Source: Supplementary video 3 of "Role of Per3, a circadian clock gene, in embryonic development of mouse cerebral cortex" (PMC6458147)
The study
The authors knock down the clock gene Per3 in newborn excitatory neurons of the mouse cerebral cortex by in utero electroporation of RNAi vectors, and examine what Per3 does in cell positioning, movement, axon growth and dendrite growth.

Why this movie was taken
It is the control recording for the time-lapse work in the cortical plate, to be compared with a matching movie of Per3-knockdown neurons. Progenitor cells in the ventricular zone of ICR mouse embryos were electroporated at E14.5 with pCAG-EGFP plus a control pSuper vector; coronal slices were cut at E16.5 and imaged live. Green is EGFP filling the electroporated cells and their progeny; unlabelled tissue is black. Single panel, lower to middle cortical plate. White arrows are drawn on the frames; the paper does not explain them, but they presumably mark followed cells. No clock or scale bar is visible in the frames supplied; slices were imaged for about 20 h and then further, but the exact span and frame interval of this movie are not given. Slice orientation in the frame is not stated.

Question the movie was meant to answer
How do control neurons behave in the cortical plate over time, in shape, direction and speed of any movement?

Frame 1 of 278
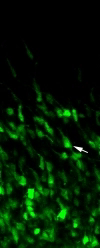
These are newborn excitatory neurons, destined mostly for upper layers, partway through their climb into the mouse cortical plate. Progenitors labelled at E14.5 in the ventricular zone have passed EGFP to their progeny, so the signal marks this cohort and fills each cell's shape, while the unlabelled neurons and radial glia around them stay unseen. From other work, such neurons pass through a multipolar stage below the plate, become bipolar, then climb radial glial fibres: a leading process extends toward the pia, the centrosome moves forward, and microtubule motors and actomyosin bring the nucleus after it in steps. Here the control vector leaves Per3 intact, giving the baseline of shape, direction and speed for comparison with knockdown.

The cohort already looks polarised. The arrowed neuron has a teardrop soma tapering into a single process, and many neighbours are spindle-shaped along the same slightly tilted axis, as expected if they share parallel glial guides. Their processes point toward the sparsely labelled region, so the pia probably lies that way, with a few slender neurons leading. Deeper cells are crowded and often rounder; they may be less polarised, or their processes may leave the focal plane. One frame cannot yet show who is moving.

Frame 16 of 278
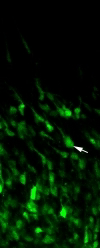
The cohort is climbing, but not in unison: the neurons furthest ahead are moving while the arrowed one mostly holds its place. The two slender leaders shift their somata away from the crowd behind thin leading processes. One gains roughly a soma length, most of it early in the interval, and the other gains less. This strengthens the guess that the pia lies that way, and uneven progress fits stepwise locomotion, in which pauses separate nuclear advances.

The arrowed neuron keeps its process extended along the shared axis, with the process now a little longer and thinner and the soma fuller. It is probably between steps, with the process reaching ahead before the nucleus follows, though a pause alone cannot prove this.

Deeper, two bright cells reshape with little net travel. One blocky soma becomes a narrow spindle. Another loses its thick oblique process and shows a thin pia-directed one, perhaps orienting onto a guide, although a process moving through the focal plane could look similar.

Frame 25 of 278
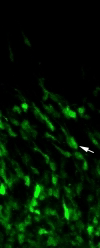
The leading neurons keep climbing by drawing the soma up behind an already extended process. In the foremost one, the rear of the cell advances about half a soma length or more toward the presumed pia while the process tip hardly moves, so the cell shortens and its soma fills out. That fits nuclear translocation, with actomyosin and microtubule motors probably hauling the nucleus into the process. Its slender neighbour gains far less.

The arrowed neuron remains paused: it slides sideways only as much as the whole slice, while its soma narrows slightly toward the process. Behind another neuron on the same axis, a rounded soma elongates into line with it, perhaps along a shared guide.

Deeper, the bright neuron that had put out a thin pia-directed process becomes a narrow spindle, its process thickening at the base but its soma not advancing. This supports earlier signs of polarisation, and cytoplasm may be entering the process ahead of a nuclear step, though the cell rotating in depth could look similar.

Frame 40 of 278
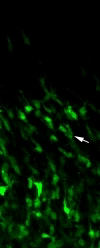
The arrowed neuron has ended its pause and taken a step. It first stretches into a narrower wedge with its rear in place. Then the rear advances by most of a soma length along its process axis, leaving a faint strand behind that may be a trailing process. This sequence fits a nucleus squeezing into the leading process, probably pulled by microtubule motors and pushed by actomyosin at the rear. The teardrop now resolves into two bodies side by side, so my earlier single-cell reading may have merged two overlapping neurons, perhaps sharing a guide.

The leaders swap roles: the foremost neuron nearly stalls, while its slender neighbour shifts its soma about one length, mostly late. Each cell therefore seems to step on its own schedule.

Deeper, a bright neuron widens at its pia-facing end and puts out a side branch without climbing. It may still be exploring, though an overlapping neighbour could mimic this.

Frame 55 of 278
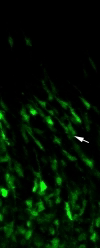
Across the upper part of the crowd, neurons are straightening into long spindles along the shared axis, and their steps remain unsynchronised. The clearest sequence is in a rounded neuron ahead of the arrow: it sends out a process, its soma bends into that process, and it then straightens about a soma length further toward the presumed pia. Another slender neuron, which comes in across the margin of the imaged field, climbs about two soma lengths. The two earlier leaders meanwhile shorten into compact bodies with little advance, their processes retracted or too faint to see.

The arrowed pair makes little net progress. It first becomes lobed and rounded, then extends a long thin process, probably preparing another step.

Deeper, the bright neuron with the side branch narrows, then draws up its rear and becomes compact as the branch disappears. Its exploration may have ended in nuclear translocation along one chosen process, although contact with a neighbour partly obscures this.

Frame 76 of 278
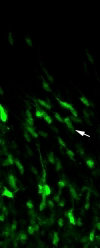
Several neurons climb by moving their contents forward into existing processes, while others stay put or shorten. The brightest neuron just ahead of the arrow is the clearest: midway through the interval most of its bright contents pass about one and a half soma lengths forward along the spindle, leaving a tapering tail, as expected for nuclear translocation. A dimmer body already lay at the front, so two neurons in line could add to the effect. Nearer the leaders, another long spindle condenses early into a compact soma with a smaller gain. The arrowed pair resolves into two somata in line, one ahead of the other, which strengthens the view that two neurons probably share a guide. The foremost leaders lengthen again with little gain. A very bright, smooth cell comes into view at the margin of the field, partly because the slice drifts.

Deeper, a bright spindle loses its pia-directed end without bringing its rear forward, then regrows a thin tip: shortening here is retraction, not a step. The compact bright neuron does not climb either, so its lost side branch did not lead straight into sustained locomotion. A long strand beside it strengthens and a deeper cell lines up along it. The strand could be that cell's leading process, the bright neuron's own, or a labelled radial glial fibre.

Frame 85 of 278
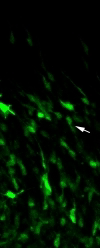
Climbing continues, but the stages of a step are spread across different neurons. The bright neuron ahead of the arrow draws up its rear while its front holds, so a long spindle becomes compact, as nuclear translocation would produce. Its neighbour does the opposite: the soma stays put while a long pia-directed process becomes prominent, probably reaching ahead of its next step, although the process may have shifted into focus. A slender neuron further toward the presumed pia advances by more than half a soma length; the arrowed pair barely moves.

Deeper, the compact bright neuron stretches late in the interval in line with the strand above it. The strand first runs into this soma, then a faint gap shows between them, so it may be the neuron's own leading process or a neighbour's.

Two very bright cells behave differently. One, by the margin of the field, turns from a smooth teardrop into a branched body with a spike pointing away from the pia; the other, deeper, extends sideways processes without its soma advancing. Both are probably exploring rather than climbing, but their identity is uncertain. Because images repeat across frames, abrupt changes need not be fast.

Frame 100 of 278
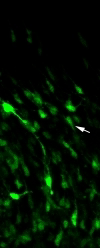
Two neurons that had processes extended ahead of them now complete steps. In the upper crowd, the neuron with the long pia-directed process moves its soma up by about a soma length or more. The process base thickens first, then the soma becomes compact as the visible process shortens, supporting the reading that the process was preparing a step. In other work, locomoting cortical neurons first swell the base of the leading process, and the nucleus then elongates and moves into the swelling (PMC5532600); the thickened base here may be that swelling, though neither nucleus nor centrosome is labelled.

Deeper, the bright spindle gathers most of its cytoplasm into a compact front body. The lobe left behind dwindles to a thin tail ending in a bead, as expected if actomyosin squeezes the nucleus forward and leaves a trailing process. A thin link joins this soma to the strand above, so the strand is probably its own leading process.

The very bright, branched cell sends a process away from the pia, which thins and then thickens, while the sideways-reaching cell lengthens and forks its process without moving. Both are probably still exploring. The neuron ahead of the arrow rounds up and branches sideways, and the arrowed pair makes little net progress.

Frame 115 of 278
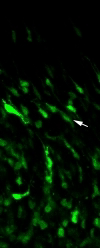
The deeper bright spindle is climbing the course its long process had laid out. Its process thickens at the base, then the brightest body shifts about one and a half soma lengths forward while a rear lobe stays behind, so the cell lengthens and the beaded tail is lost from view. The nucleus has probably entered the process, with motors pulling and the rear still to be contracted, although the rear lobe could be another cell. This supports the strand being its own leading process.

The arrowed neuron stretches along the shared axis and gains about half a soma length, most of it late. Ahead of it, a blurred pair condenses into two compact bodies about a soma length nearer the presumed pia, and a slender leader gains about a soma length. The neuron ahead of the arrow loses its side branch without climbing.

The very bright cell draws its soma out toward its deep process, raises and loses a side spike, and sprouts short pia-facing processes, yet barely moves. The sideways-reaching cell loses its fork while staying put. Both cells are remodelling processes without locomotion.

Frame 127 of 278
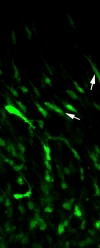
The leaders keep climbing while cells behind them rearrange. The foremost neuron gains about a soma length, and the newly arrowed one, coming in at the margin of the field, brings its thicker cell body forward into its long process, probably starting a nuclear step.

The first arrowed pair changes from two linked bodies into one long spindle. The front body lengthens, the rear one separates and fades, and the arrow shifts to the spindle. The rear cell may have left focus or moved its contents forward, so this is not clear proof of a step. The supposed side branch of the bright neuron ahead disappears, leaving a separate dim spindle, so it was probably an overlapping neighbour.

Deeper, the climbing spindle gains little: its front holds while its brightest part draws up by half a soma length or less, and the rear lobe stays and may be another cell. The very bright cell loses its spikes and smooths into a teardrop with a deep tail, while the sideways-reaching cell extends a thin pia-directed process and its contents spread along the base; neither travels much.

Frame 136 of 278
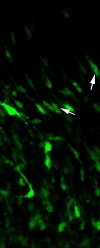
The sideways-reaching cell seems to commit to its pia-directed process and begins locomotion. The process first thickens at its base. Most of the cell's contents then move around the bend into that base, reducing the former sideways soma to a thin beaded strand. The nucleus has probably followed the chosen process while the old arm became a trailing process, supporting the earlier guess that this cell was exploring. In other work, a multipolar neuron first grows a horizontal or ventricle-directed process that becomes its axon, then makes a pia-directed process dominant and trails the axon behind (PMC4231986), so the old arm might already be an axon; EGFP alone cannot tell.

The deeper bright spindle condenses into a compact front body that holds its place, while a second body draws up close behind it. This could be rear contraction, but two distinct somata sharing a path now seem more likely.

A slender neuron at the opposite margin of the field gains about a soma length, mostly late, and the foremost gains less. The upper-arrowed neuron's soma fills its process, continuing its step. The other arrowed spindle separates into two overlapping bodies, so my single-spindle reading was probably wrong. The very bright cell regrows pia-facing processes but hardly travels.

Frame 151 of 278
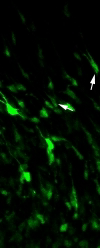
The neuron that had switched from sideways exploration to a pia-directed process completes a clear locomotory step, strengthening that reading. Its soma first straightens out of the bend and squeezes into a narrow spindle as the process thickens, while the old sideways arm breaks up into faint remnants. The soma then regroups about one and a half soma lengths further along, with a thin process again reaching ahead. This fits a nucleus deforming as motors pull it and actomyosin contracts behind, though repeated images prevent judging its speed.

The bright deeper front body elongates and tilts into an oblique pia-directed process with little advance. The rear body dims and the gap between them narrows, so whether this is one cell or two remains unresolved.

A slender leader gains more than a soma length, mostly late. The upper-arrowed neuron pauses, its process tip now divided, unless a neighbour overlaps. The very bright cell lengthens two pia-facing processes while its tail shortens and its soma stays put, so process growth alone is not moving it.

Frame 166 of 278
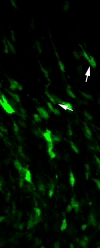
Several neurons now turn extended processes into steps. The very bright cell at the field margin, which had long remodelled without travelling, draws in its deep tail, and its broad soma narrows along the pia-facing processes as their shared base thickens, mostly late. Its rear follows only modestly, so its nucleus is probably just entering the process: the earlier outgrowth may have been preparation. The neuron that had bent out of its sideways form does not repeat its step and holds its place.

A deeper spindle completes a clearer step: its process thickens, then a compact soma emerges more than a soma length ahead, leaving dimmer bodies behind, probably neighbours. A slender leader advances over a soma length, fastest early, behind a long fine process.

Branching need not mean progress. The bright front body splits its single oblique process into two prongs, then shortens them into a blunt front, gaining less than half a soma length. It may be choosing between routes. The upper-arrowed neuron does move under its fork, its soma edging forward by about half a length; an overlapping neighbour remains possible. The other arrowed pair lengthens along the shared axis with little net travel.

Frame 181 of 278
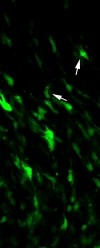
The arrowed neurons now convert process-bearing shapes into steps at different moments. The lower-arrowed neuron separates early from the brighter neighbour it overlapped, confirming two cells: its soma shortens and shifts nearly a soma length into its bent process, then pauses, still curved. The upper-arrowed neuron first holds a forked shape, then in the second half of the interval condenses into a compact soma nearly a soma length closer to the presumed pia, with fine processes around it and a thin strand behind. Its nucleus has probably entered one branch while the other was withdrawn.

A slender leader also climbs over a soma length, mostly early, shortening the long process ahead of it.

Deeper, the bright rear body draws up into the front body, which barely advances but sprouts short pia-facing processes. This favours rear contraction in one cell, though two touching neurons remain possible. The very bright cell at the field margin keeps two prongs and gains little, and its front now runs out of view, so nuclear entry into the process cannot be confirmed.

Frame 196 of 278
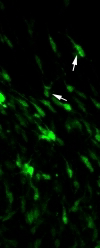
The upper-arrowed neuron rebuilds its leading process after its step: a fine oblique process reaches toward the presumed pia, then thickens at its base as the compact soma stretches into a spindle behind it. It gains little distance, so it is probably preparing another nuclear advance. The lower-arrowed neuron briefly appears joined to a long thin strand, then shows a short forked tip without climbing; the strand could be its own process or the trailing process of the neuron ahead.

Deeper, the bright rear body comes up beside the front body, with a gap between them, before both send out prongs. This now favours two touching neurons, against my rear-contraction reading. Nearby, a blocky cell resolves into a slender spindle with a long pia-directed process and a smaller separate body, probably polarisation alongside an overlapping neighbour.

The very bright cell at the field margin slides most of the way out of view toward the presumed pia, so its slow step cannot be followed further. The bright neuron that had earlier bent out of its sideways form and stepped is now stalled: it raises a long sideways process, which thickens and is then lost, while the soma stays put. It seems to be exploring again, although a neighbour could own the process.

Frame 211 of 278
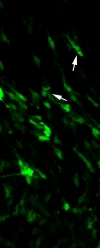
Neurons keep turning pre-extended processes into steps. Below the lower arrow, a spindle first shortens behind its long thin process, then late in the interval appears about a soma length or more further along the same line, leaving a small bright remnant that may be trailing cytoplasm. The upper-arrowed neuron shows the stage before this: its process thickens and its soma narrows while its rear holds, so the nucleus is probably squeezing in. The lower-arrowed neuron keeps its forked tip without climbing. Its neighbour lengthens a pia-directed process, then stretches its soma into the base.

Deeper, the brightest body of the touching pair shifts by roughly half a soma length or more and bends into a crescent, while the lower body stays behind across a gap, further favouring two neurons.

The stalled bright neuron is being crowded. A thin strand had run from it to a smaller soma behind; late in the interval that soma and strand disappear and a lobe appears against the bright neuron's rear. The strand was therefore probably the follower's leading process, and the follower has probably climbed over a soma length to close up. A long, fine sideways process also extends from the stalled cell while its soma stays put. This may be exploration or an early axon; its shape alone cannot decide.

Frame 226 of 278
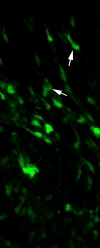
The neurons crowded around the bright touching pair now separate, and each shows its own polarity. The crescent-shaped body condenses into a compact soma with little advance, and only a fine process still reaches a neighbour ahead. The lower body sends out a long, thin pia-directed process, then draws its soma about half a length into line behind it. These independent movements settle the rear-contraction question: they are two neurons. Another soma climbs over one length to queue behind the lower one, probably on a shared guide.

Higher up, the lower-arrowed neuron's neighbour moves about a soma length into its extended process, mostly mid-interval, with a second soma following. A dim neuron passes the upper-arrowed one, whose own soma gathers forward by about half a length behind a branched process tip. The lower-arrowed neuron fills out without clear locomotion.

The stalled bright neuron loses its long sideways process early and stays in place, so a transient exploratory process now seems likelier than an axon, unless it left focus. Its bright outline widens as the lobe behind it and an elongated body beside it press in and can no longer be told apart, so neighbours are probably gathering around it.

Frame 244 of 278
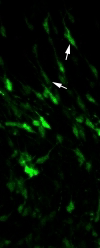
The stalled bright neuron proves to sit in a cluster. A petal-like body swells beside it, then separates as a spindle-shaped neuron with its own long, fine process, while a dimmer body resolves on its pia-facing side. The transient sideways processes I called exploration or a possible axon may therefore have belonged to such neighbours, at least in part. The neighbour that separates moves past on its own process while the bright soma stays put.

In the touching pair, the compact bright neuron builds a step: its process to the neighbour thickens early, its soma tapers into the base, then the rear follows late by over half a soma length. The lower neuron moves about a length and lines up with an elongated body ahead, so their boundary is unclear.

The upper-arrowed neuron first stretches into a thin spindle, then shifts its main bulk about one length forward, as in nuclear translocation. The lower-arrowed one stays lobed until late, when the arrow moves to a dim, slender spindle ahead while a lobe remains behind: probably one of two overlapping neurons stepping away.

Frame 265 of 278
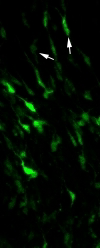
A bright neuron in the group around the former touching pair completes a clear step, moving about one and a half soma lengths toward the presumed pia. It first narrows in place, advances mostly mid-interval behind a long thin process reaching the neighbour ahead, then fills that process's base. The nucleus has probably been pulled in and may be preparing to move again. Beside it, an elongated sideways body compacts and raises a thin pia-directed process, probably reorienting.

The lobed neuron by the lower arrow rounds up, then its main bulk enters a thickened leading process, leaving a forked lobe that could be trailing cytoplasm or a second cell. The arrow moves to a compact dim soma already visible ahead earlier, so its jump does not prove the slender spindle travelled that far. The upper-arrowed neuron gains about a soma length, while its neighbour climbs about two.

The stalled bright neuron now tapers into a single pia-directed process as the cluster ahead largely disperses, but its soma still has not climbed.

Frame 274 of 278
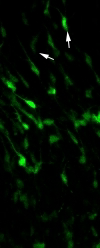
The stalled bright neuron steps again. It is the cell that had bent out of its sideways form and stepped once, then held within about half a soma length while neighbours gathered and dispersed. Its broad soma narrows into the base of its single pia-directed process, then rounds up about one soma length along it, as expected when motors pull the nucleus forward and actomyosin contracts behind. A dim, branched body stays behind on a thin bridge. It raises its own pia-facing prongs, so it is more likely a neighbour left by the dispersing cluster than trailing cytoplasm.

Near the lower arrow, the long neuron draws up its rear into a compact soma, while the forked lobe behind becomes a separate round body, favouring two cells. The upper-arrowed neuron also contracts its rear while its front barely moves.

Deeper, an isolated spindle climbs more than a soma length, its tail shortening. A bright sideways-branched body resolves into a neuron with a long, thick pia-directed process and a separate neighbour, so some of its apparent branching was probably overlap.

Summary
Newborn excitatory neurons climb the cortical plate by locomotion: a leading process extends toward the presumed pia, its base thickens, the soma narrows into it, and the cell regroups further along. From other work, a swelling at the process base precedes nuclear elongation and nuclear movement, driven by microtubule motors and actomyosin (PMC5532600), along radial glial fibres; none of these is labelled here. Times are frame numbers. The 278 frames hold only 56 distinct images, each shown for three to six frames.

At frame 1 the upper cohort was already polarised along a shared axis, above a crowded deeper zone. The upper third of the field held under 1% of the EGFP signal at frame 1 and about 22% by frame 274, while the deepest third fell from about 70% to 26%: the cohort moved up. Steps were unsynchronised. One deeper neuron bent from a sideways form into a pia-directed process (frames 124–136) and advanced about one and a half soma lengths by frame 151. It then stalled from about frame 154 to 265, while neighbours crowded around it and dispersed, before stepping about one more length by frame 274. Another very bright cell remodelled for about 100 frames with little travel, then crept out of the field (about frames 190–199). The upper-arrowed neuron stepped repeatedly and climbed about five soma lengths from frame 136 to 274.

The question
Partly answered. Control neurons are mostly spindle- or teardrop-shaped with one main leading process, sometimes forked, and they travel along a shared tilted axis toward the presumed pia. Movement is saltatory: processes extend or thicken, somata advance about one-half to two lengths, then pause. The best evidence is frames 124–151 for reorientation and stepping, 136–274 for the upper-arrowed neuron's net climb, and 154–274 for a long stall followed by a step.

Speed is only provisional. The companion control recording carries a clock showing about 15 minutes per image; if this movie shares that spacing, it spans about 14 h, and the upper-arrowed neuron climbed its five soma lengths in about 7 h. There is no scale bar, and slice drift adds error. The lower-arrowed track is unreliable because overlapping neurons repeatedly confused its identity. One movie cannot show a Per3 effect.

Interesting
First, a sideways arm became a thin strand as the soma entered a pia-directed process (frames 124–151). In other work, the axon starts from a horizontal or ventricle-directed process before the pia-directed one becomes dominant (PMC4231986), so the old arm may be a trailing process or an axon. The switch is clear; the arm's fate is not. Centrosome and axon markers in sparsely labelled cells would test it.

Second, neurons often queued along one line and then stepped separately (frames 196–244), and the reoriented neuron stalled while others closed up on it and one passed it, stepping again once the cluster thinned (frames 205–274). Neighbours ahead may delay those behind. I am moderately sure of the alignment and crowding and unsure of any interaction, since the stall began before the crowding was obvious. Labelling radial glia in a second colour, with volumetric tracking, would test whether step timing depends on neighbours.

Third, forked leading processes sometimes preceded a step, with one branch apparently withdrawn (frames 151–181), so neurons may choose between routes. Confidence is low to moderate because overlap mimics branching. Single-cell labelling with nuclear and centrosomal reporters would show whether centrosome entry predicts the chosen branch.

